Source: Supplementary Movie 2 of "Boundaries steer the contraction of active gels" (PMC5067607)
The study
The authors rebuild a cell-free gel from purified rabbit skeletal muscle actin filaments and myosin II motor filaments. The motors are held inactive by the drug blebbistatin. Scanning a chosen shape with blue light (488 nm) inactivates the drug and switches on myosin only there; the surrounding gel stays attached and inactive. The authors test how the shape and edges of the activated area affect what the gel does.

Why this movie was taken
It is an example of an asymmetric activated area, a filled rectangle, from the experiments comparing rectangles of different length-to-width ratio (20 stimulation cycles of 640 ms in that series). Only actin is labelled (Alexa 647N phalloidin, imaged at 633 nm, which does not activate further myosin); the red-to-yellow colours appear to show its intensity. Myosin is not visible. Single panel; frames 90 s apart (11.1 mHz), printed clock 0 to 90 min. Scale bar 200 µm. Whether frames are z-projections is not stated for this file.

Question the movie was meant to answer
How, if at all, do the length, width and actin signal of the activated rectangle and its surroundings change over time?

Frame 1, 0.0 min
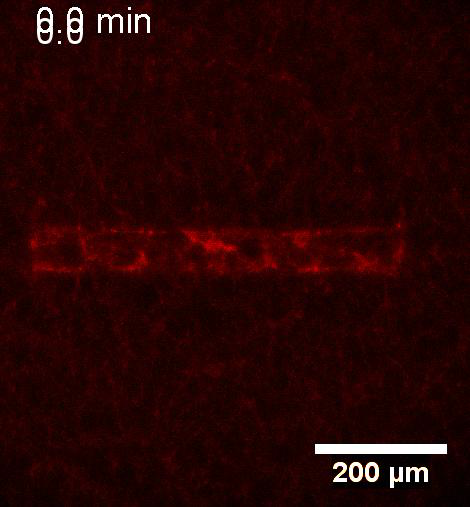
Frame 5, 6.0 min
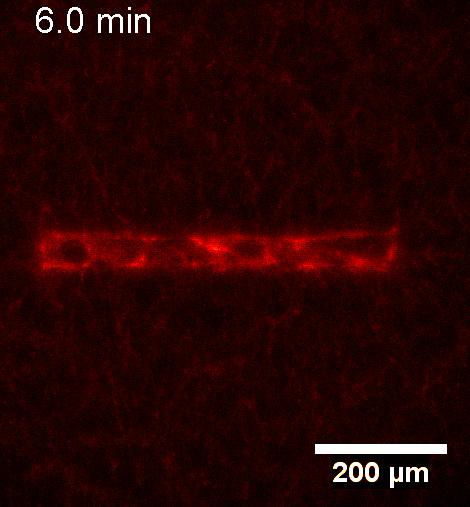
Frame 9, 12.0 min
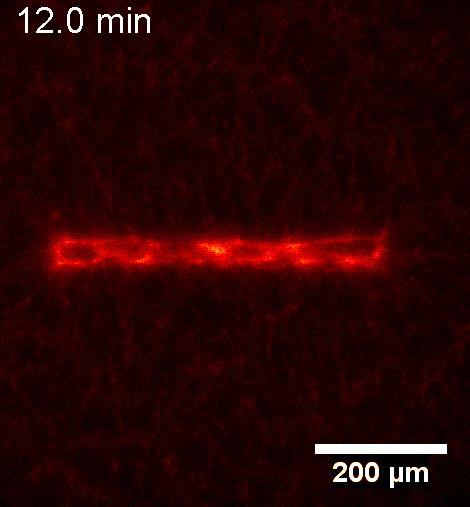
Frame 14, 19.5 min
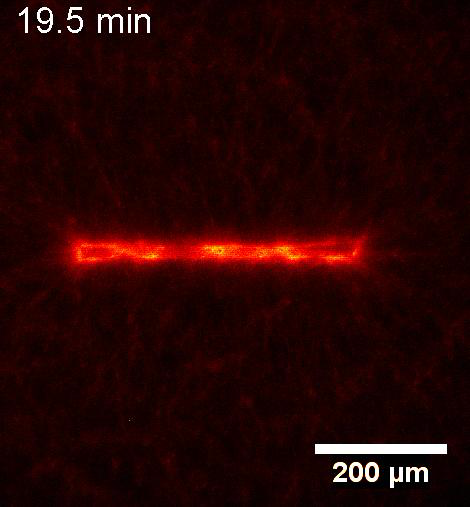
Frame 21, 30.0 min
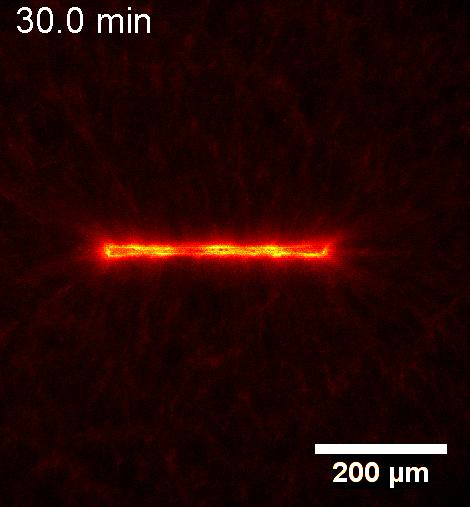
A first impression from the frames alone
The faster-contracting axis switches: narrowing leads, stops near 20 µm, and shortening continues for about another hour. Frames: by my earlier estimates the strip goes from about 560 x 70 µm to 345 x 22 µm at 30 min, then to about 184 x 20 µm at 90 min. The length-to-width ratio therefore rises from 8 to about 16 and then falls to 8-12. A gel with uniform isotropic stress and no resistance would keep its ratio. Established knowledge: strain anisotropy in an attached active gel depends on shape and on resistance at the boundary. Inference: early anisotropy may come from easier compaction across the thin axis, and the later reversal from that axis reaching a density limit first. The reversal means that a single final aspect ratio would understate the transient anisotropy.

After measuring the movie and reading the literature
Gel strip narrows first, then keeps shortening
A light-activated rectangle of muscle-protein gel quickly becomes thin, stops narrowing after about half an hour, and then keeps shortening for most of another hour, so it becomes more elongated for a while and then less so, which the authors themselves already report and plot.

The reader saw correctly, in the one rectangle available. It begins 574 µm long and about 65-70 µm wide. Width is nearly flat by 30-36 min; length goes on from 359 µm at 30 min to 200 µm at 90 min. Dividing the strip into eight sections, narrowing finishes before shortening, and the length-to-width ratio rises and falls, in 8 of 8 at half contrast and 7 of 8 at a stricter threshold, the failure tracing to a faint early strip. A halo-separating fit and two physical rims give the same order. Fractional rates cross at 27-30 min, whereas absolute speed is always greater along the length.

The numbers depend on how an edge is defined. Arrested width runs from 13 to 28 µm, and peak ratio from about 13 to 25 (47 by rim spacing). So 'near 20 µm' is not a constant, and return to the starting ratio is seen by some rules only: the rims end at 27 against 12 at the start. Blur does not explain the arrest, because close rims stay resolved, and a brightness step at 52-54 min is too late. The circle, which has no short axis, stays nearly round.

The description that fits best is two relaxation times: 6-7 min across and 15.7 min along, with 13 min for the circle between them. The paper fits the same law to its series.

The cause is untested. A density limit is neither shown nor excluded. For it, half-contrast area falls only 10% after 45 min while length falls 27%, and signal levels off from 36 min. Against it, area was still falling steeply, from 9067 to 6348 µm², while narrowing was stopping, and halo-separated area falls from about 4480 to 2920 µm² after 36 min. Brightness on a colour scale and an unseen vertical axis prevent a verdict.

None of the observation is new. The text cites this movie and states that the short side contracts first, with a transient maximum in aspect ratio. Figure 3a plots both axes; Figure 3b plots maximum and final ratio, about 25 and 11-12 for initial ratio 8, near my top-hat values of 24.6 and 13.8. Supplementary Figure 2 shows the series. A referee described the switch from this very movie and proposed densification; the authors disagreed. The nearest independent result is the free actomyosin sheet, whose thin axis contracts first (PMC6018151). The finding is real in direction and already published.

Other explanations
1. A density ceiling stops the width first (the first reader's inference; about 30% that it contributes, undetermined). For, from my own data: after 45 min half-contrast area falls only 10% (6348 to 5691 µm²) while length falls 27%, and from 60 to 90 min it is flat; band signal levels at about 400-430 from 36 min. Half-contrast width rises from 23 to 28 µm. The authors name maximal packing as one possible end point, and a referee raised densification. Against: between 30 and 45 min, when width is stopping, half-contrast area still falls from 9067 to 6348; top-hat area falls from about 4480 at 36 min to 2920 at 90; mid-strip steepest-edge width does not rise late. The colour scale may compress high signal and the vertical axis is unseen. The authors argue that equal initial and final ratios exclude excluded volume.
2. Blur or threshold makes the reversal (under 5%). Against: five criteria and 8 of 8 sections at half contrast. It does set the absolute widths and ratios.
3. Focus or stage change (under 5% for the arrest). The 52-54 min step is too late; it could affect later brightness.
4. Drainage through the thin axis first (about 15%, untested). For: the same order of axes in free sheets. Against: the source reports size-independent time constants.

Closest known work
PMC5067607 (source; opened): same movie, same result, plotted and modelled. Nothing is left as new in the observation.
PMC6018151 (passages opened): actomyosin sheets whose thin vertical axis contracts first (time ratio about 1/3), lateral contraction starting once that is essentially complete. Same order; differs in being free, in composition, and in the axis being vertical.
PMC4764591 (passages opened): microtubule networks in extract, constant final fraction with width-dependent time, read as a preferred density. Same fixed end fraction; different filaments and a single measured axis.
PMC5007339 (passages opened): light-activated disordered actomyosin with telescopic contraction; names anisotropic and asymmetric activation as future work.

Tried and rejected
Late true widening: present at half contrast, at 70% and in the second moment (27 to 32 µm), absent in the mid-strip steepest edge and unclear in rim spacing; not accepted, not excluded. Display saturation: no pixels at or above the chosen white level of the summed colour scale, but this does not show that the scale is linear. Arrest at an absolute width near 20 µm: the value runs from 13 to 28 µm with edge rule (more by second moment), and the circle stops at about 155 µm; rejected as a constant. Steepest-edge widths in end sections before about 30 min picked inner rims and were not used. Left-end top-hat fits at 81 and 90 min failed. One 70% section test failed.

